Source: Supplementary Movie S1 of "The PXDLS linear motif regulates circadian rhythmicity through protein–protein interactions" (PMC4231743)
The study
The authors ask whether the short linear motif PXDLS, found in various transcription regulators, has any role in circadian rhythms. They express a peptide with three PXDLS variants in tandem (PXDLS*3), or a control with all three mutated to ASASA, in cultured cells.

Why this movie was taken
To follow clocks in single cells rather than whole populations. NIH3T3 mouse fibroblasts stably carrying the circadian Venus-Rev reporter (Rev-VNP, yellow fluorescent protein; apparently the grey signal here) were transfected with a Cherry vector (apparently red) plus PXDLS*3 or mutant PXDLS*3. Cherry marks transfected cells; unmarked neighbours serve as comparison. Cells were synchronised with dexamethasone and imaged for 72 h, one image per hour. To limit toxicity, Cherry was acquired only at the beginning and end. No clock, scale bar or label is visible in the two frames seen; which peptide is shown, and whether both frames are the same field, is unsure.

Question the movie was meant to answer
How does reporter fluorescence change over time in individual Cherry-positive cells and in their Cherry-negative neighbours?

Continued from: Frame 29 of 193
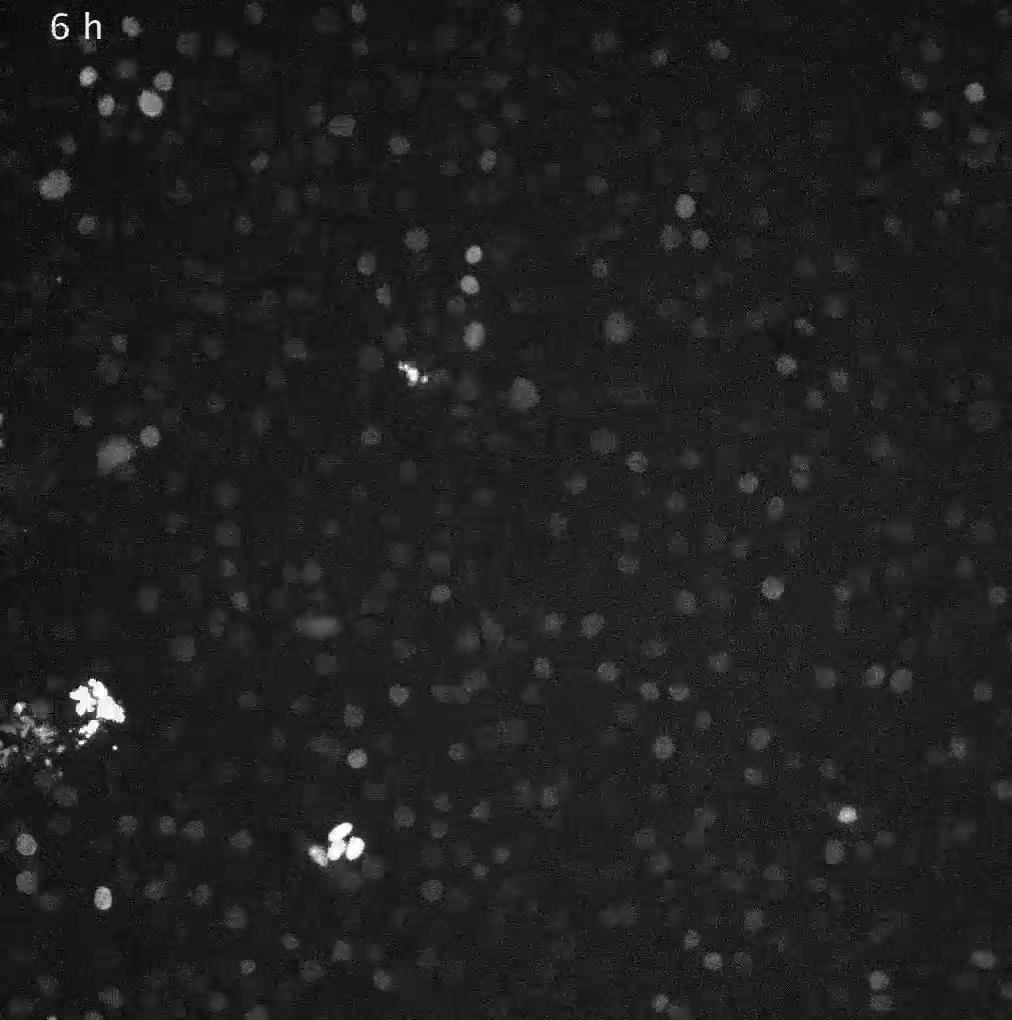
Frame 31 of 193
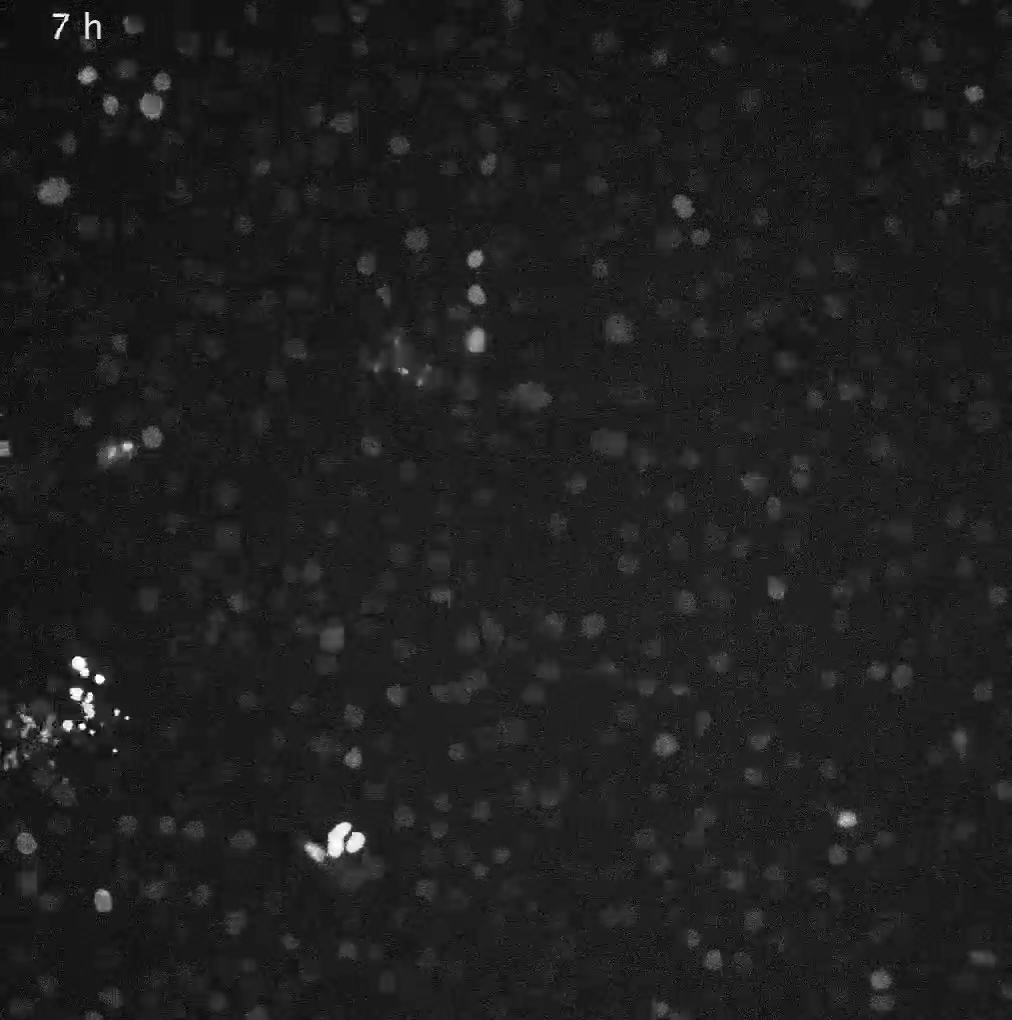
The outer damaged cell in the lower-left cluster has broken up: its lobes have separated within an hour into a scatter of compact, rounded pieces that look like apoptotic bodies. Blebbing followed by this fragmentation makes apoptosis the best reading, though its trigger is not shown. The nucleus that collapsed last hour, left of the rounding cells, has also lost most of its signal, leaving a few bright specks around a faint haze. Dispersal, membrane leakage or loss from focus could explain this, but it fits continuing breakdown.

The far-left diffuse cell now contains two small bright spots. Daughter nuclei reimporting Venus would look like this, but they are unequal, so early fragmentation remains possible. Above the bright group, another suspected mitotic cell has shortened, consistent with rounding. The former spindle-shaped cell has widened without visible daughters.

Venus continues its shared fall, to a little over half the starting total. One nucleus near the centre runs against it, doubling since 5 h, which a passive loss such as bleaching cannot produce; a different clock phase or a stressed transfected cell could.

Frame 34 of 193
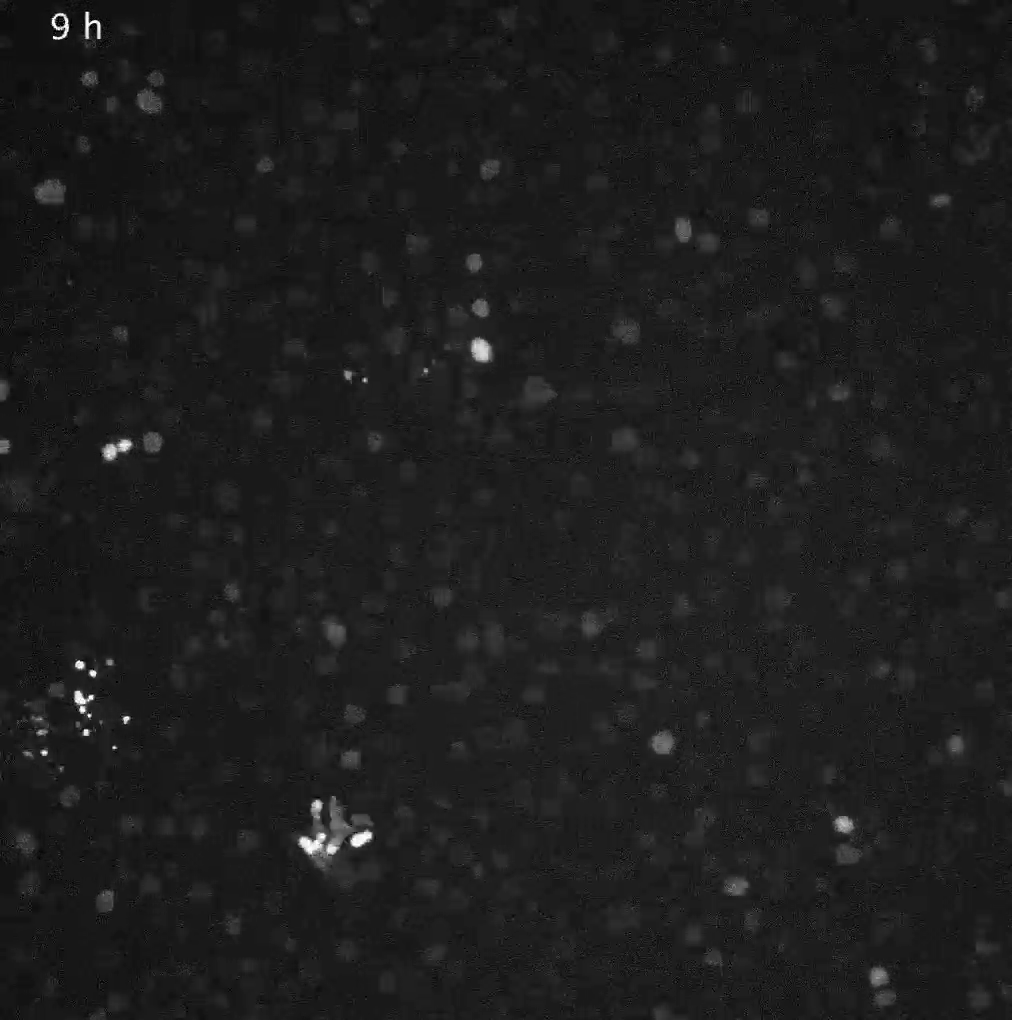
A cell in the bright group below centre is probably dying. Over two hours its compact nuclei gave way first to one dim, ragged patch beside three bright nuclei, then to bright lumps joined by fainter finger-like extensions. Signal reaching these projections suggests Venus leaking into a blebbing cell body, though a mitotic cell could also spill Venus. At least one neighbouring nucleus remains compact.

The far-left cell now looks like a completed division: its haze has cleared as two bright, similar-sized bodies formed, fitting Venus reimport into daughters. By contrast, the former spindle-shaped cell has stayed diffuse for about five hours without daughters. That is long for fibroblast mitosis, so my earlier reading weakens; arrest or nuclear rupture is possible. Dead-cell debris elsewhere has thinned to specks.

The shared fall continues: total Venus is below half its starting value, and the typical unmarked nucleus is near a quarter to a third. Reduced *Rev-erbα* transcription plus PEST-driven turnover remains the best reading. The central nucleus that began rising hours ago is still brightening and is now among the brightest, so bleaching or focus drift cannot be the whole explanation.

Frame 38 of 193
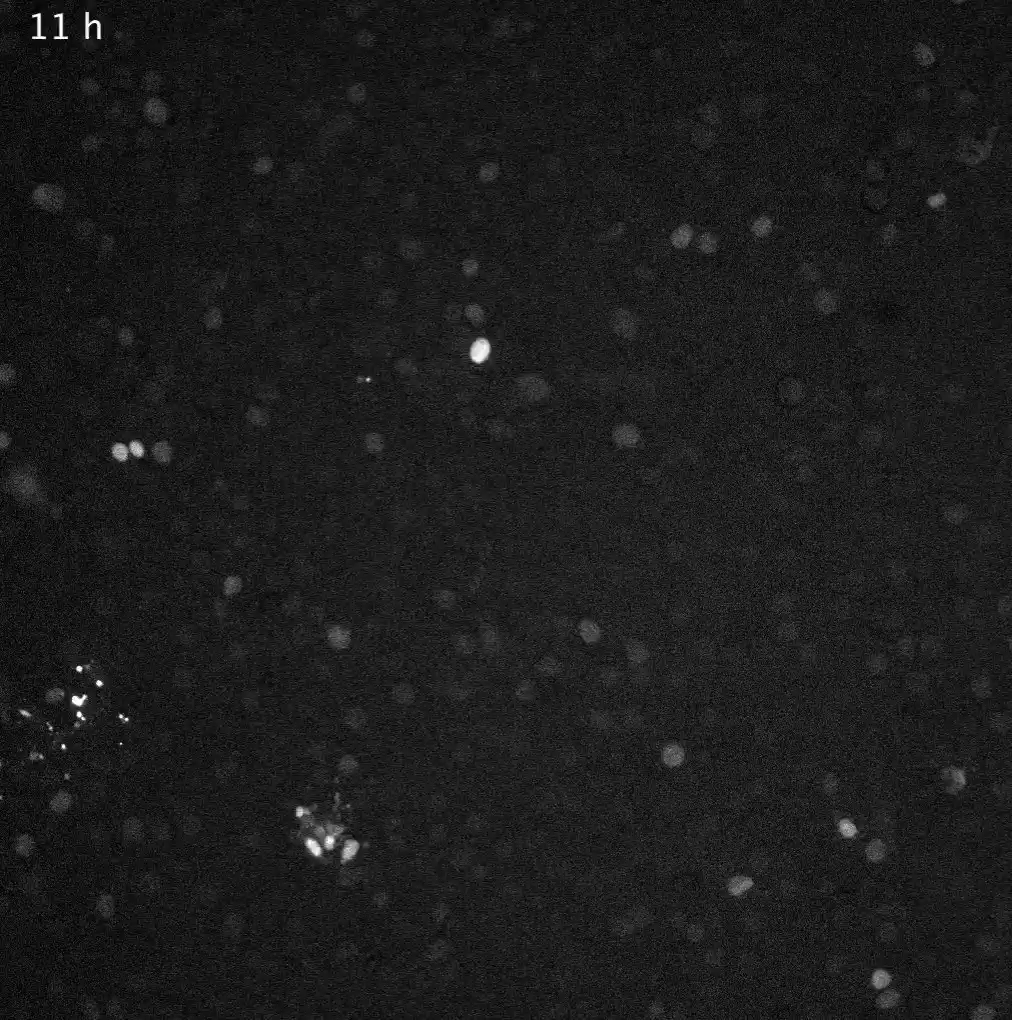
The shared fall in Venus continues: over two more hours most intact nuclei have dimmed, and many faint ones have sunk toward background. Decline in so many cells probably reflects clocks in a phase of lower *Rev-erbα* transcription, with PEST-driven turnover clearing older Venus. The brightest central nucleus has instead kept climbing and is now close to saturation. Bleaching may contribute to the fall; a later collective rise would limit its share.

In the group below centre, the finger-like extensions have broken into beads and faint fragments while about three neighbouring nuclei stay compact. This favours apoptosis of one cell over mitotic spillage. The pair at the far left has separated into smooth oval nuclei, supporting completed division.

The former spindle-shaped cell now shows one large, dim, soft-edged oval signal and no daughters. A single nucleus may have reformed after failed mitosis or a rupture, but the patch is larger and hazier than neighbouring nuclei, so it may still be Venus filling a contracted cell body. Without a DNA marker this cannot be settled.

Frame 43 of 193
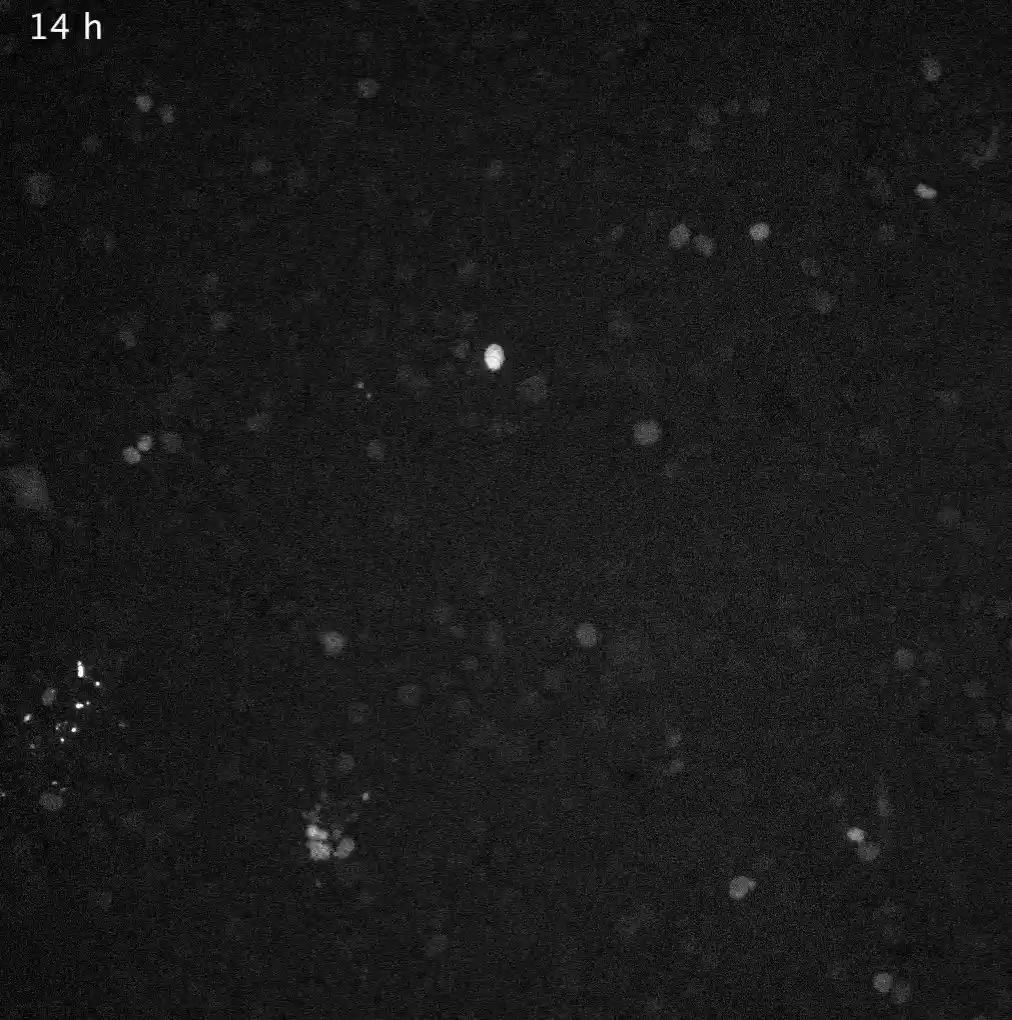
Venus keeps falling across the layer, so most clocks are probably still in a phase of low *Rev-erbα* transcription while the PEST tag clears older reporter. The fall is uneven: the daughter pair at the far left dims steadily, whereas one large nucleus right of centre, under a cell weakly marked with Cherry at the start, has risen slowly since about 8 h. A nucleus rising against the layer cannot be explained by bleaching or a field-wide focus change, and suggests a different clock phase or altered reporter control. Internal texture now shows in the brightest central nucleus, suggesting it is less saturated.

Cells keep dividing. A nucleus near the upper left blurs away and returns within two hours as two smaller nuclei; another, right of the bright group, spreads into haze, then becomes a dim pair. A nucleus above the bright group vanished within an hour without visible daughters, so its fate is open.

In that group, debris fades around dimmer nuclei. The former spindle-shaped cell keeps one dim, fuzzy patch without a sharp nuclear edge, so nuclear import has not clearly recovered.

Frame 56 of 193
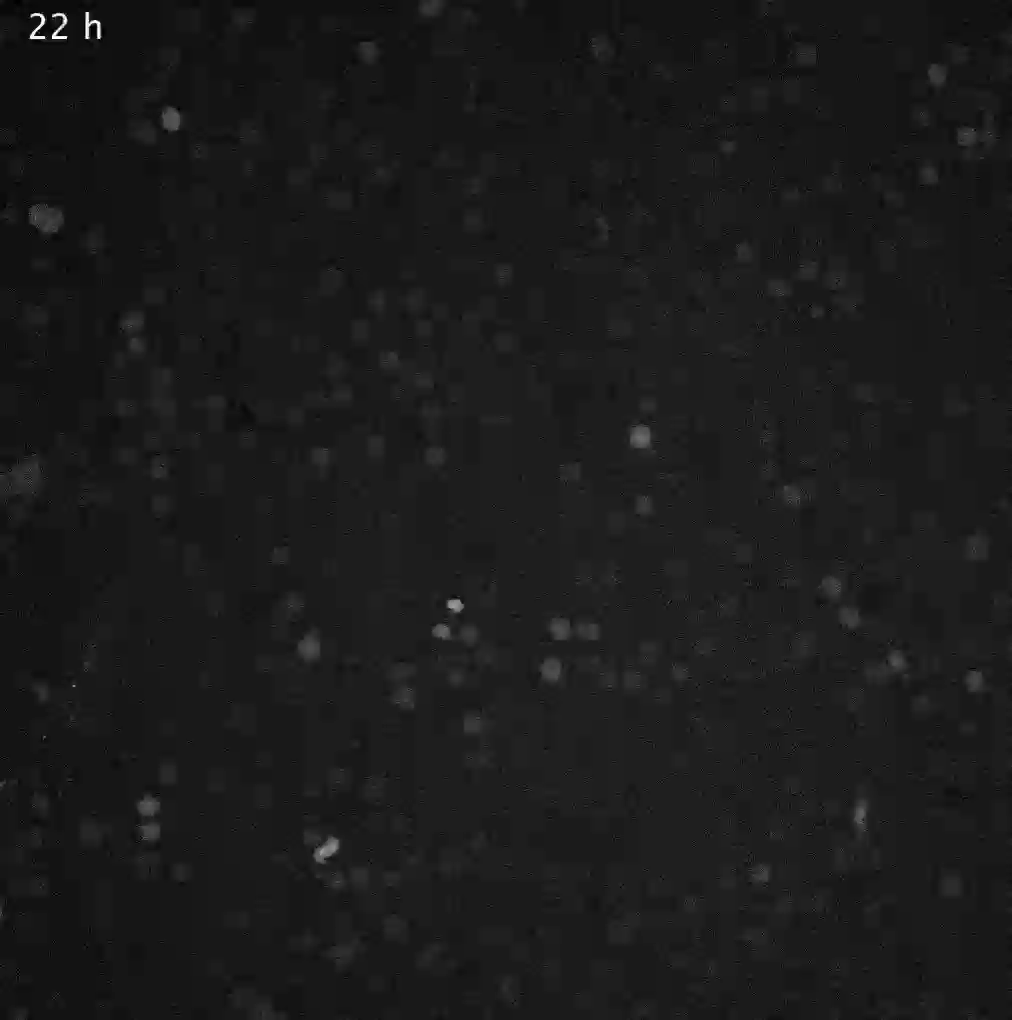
Many clocks have passed their trough and begun the next rise. Venus is lowest across the layer at about 15-19 h, then nuclei brighten by 20-22 h. This fits CLOCK–BMAL1 reactivating *Rev-erbα* as PER–CRY repression lifts, with Venus following after maturation. As the test I set, this collective recovery argues against bleaching as the main cause of the earlier fall. Whether Cherry-marked cells lag cannot be judged without Cherry here.

The large nucleus right of centre climbed through that trough, then at 21 h its Venus spreads into haze and by 22 h is compact again, with little change in total signal. Venus has therefore moved between nucleus and cytoplasm, through rupture and repair or an abortive mitosis.

Below the centre, one nucleus brightens and enlarges from 17 to 20 h, then is replaced by two small, brighter bodies, probably daughters. The brightest central nucleus breaks into a compact piece and a ragged patch at 18-19 h, then disappears without clear daughters, so rupture or death is as likely as mitosis. A bright nucleus at lower right breaks into specks, suggesting apoptosis. The former spindle-shaped cell thins to an elongated smear, so no single nucleus clearly survived.

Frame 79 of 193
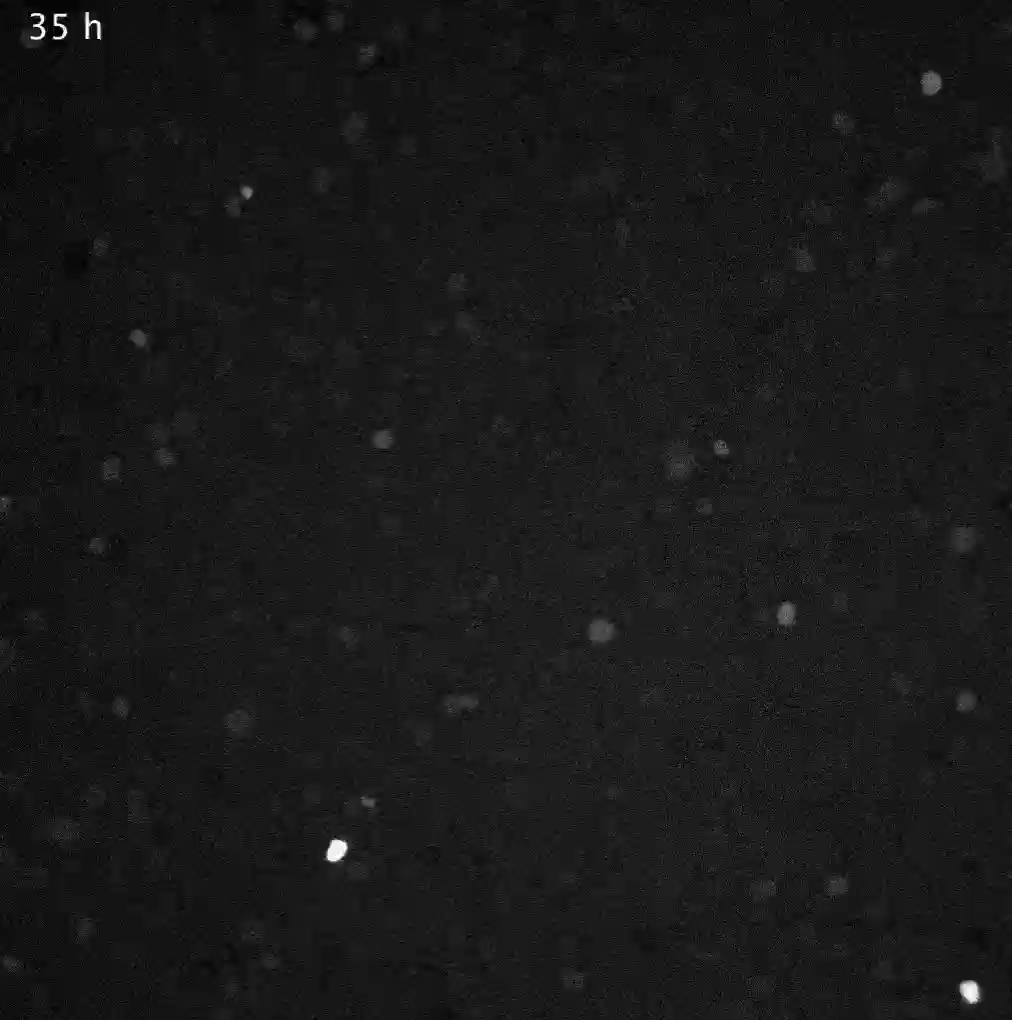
Most clocks have now crested and entered their second fall. Venus gains strength across the layer to a broad high at about 23-27 h, then fades until most nuclei are barely detectable by 33-35 h. This fits renewed PER–CRY repression of *Rev-erbα*, with the PEST tag clearing older Venus; a fall, rise and fall argues further against bleaching as the sole cause. The crest is well below the starting level, so spreading phases, dilution or some bleaching may also lower it. The paired nuclei at the lower left follow this course together, but a few others stay bright, suggesting phase or amplitude differences.

Two cells break the pattern. The lobed body near them condenses by 26 h and stays saturated and nearly stationary, more like a condensed dying cell than a clock. Another at the lower right becomes compact and intensely bright as its neighbours dim.

Right of centre, the nucleus that dispersed and recovered at 21-22 h disperses again from 24 to 29 h, then becomes one compact signal by 30-33 h without clear daughters. Its total Venus stays roughly constant throughout, so the protein is changing compartment, not being made or lost in bursts. Repeated rupture and repair, or mitotic rounding followed by slippage, would do this.

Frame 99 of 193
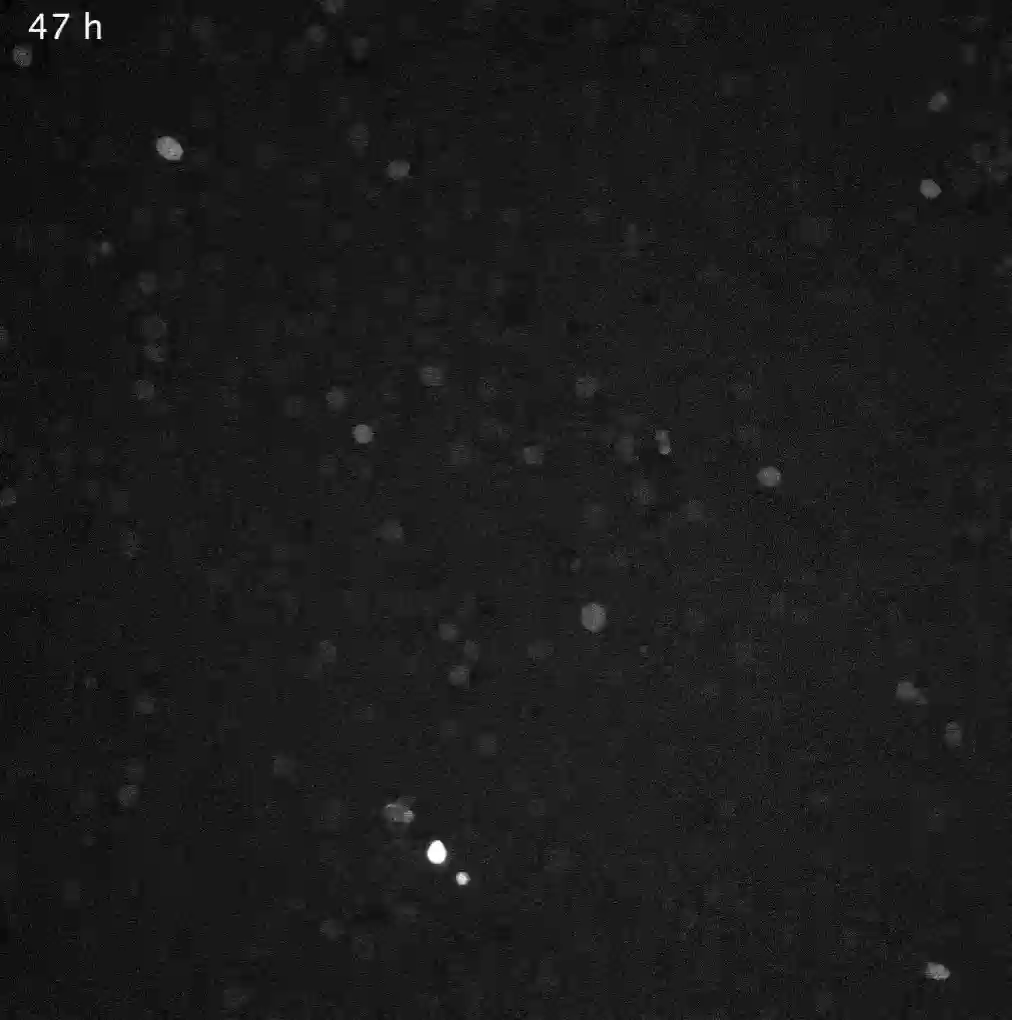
The clocks have probably passed a second trough and started their second observed rise. Venus stays low across most of the layer from about 37 to 43 h, then many faint nuclei re-emerge from 44 to 47 h, fitting renewed CLOCK–BMAL1 drive on *Rev-erbα*. The earlier low came at 15-19 h, so the spacing is roughly a day, as expected for a circadian rhythm. The rise is uneven: a nucleus near the upper left becomes one of the brightest by 45 h, while the large oval nucleus below centre barely changes, so phase or amplitude differs between cells.

Two cells at the lower left brighten and contract at 37-39 h, then lose their signal by 41 h without clear daughters. Death is likelier than a clock-driven pulse, though mitotic dilution remains possible.

The saturated condensed body nearby shifts sideways by 47 h beside a smaller bright piece, so it is no longer stationary; neighbours may be moving a corpse. The compact lower-right nucleus shrinks, then dims and broadens, leaving death or division open.

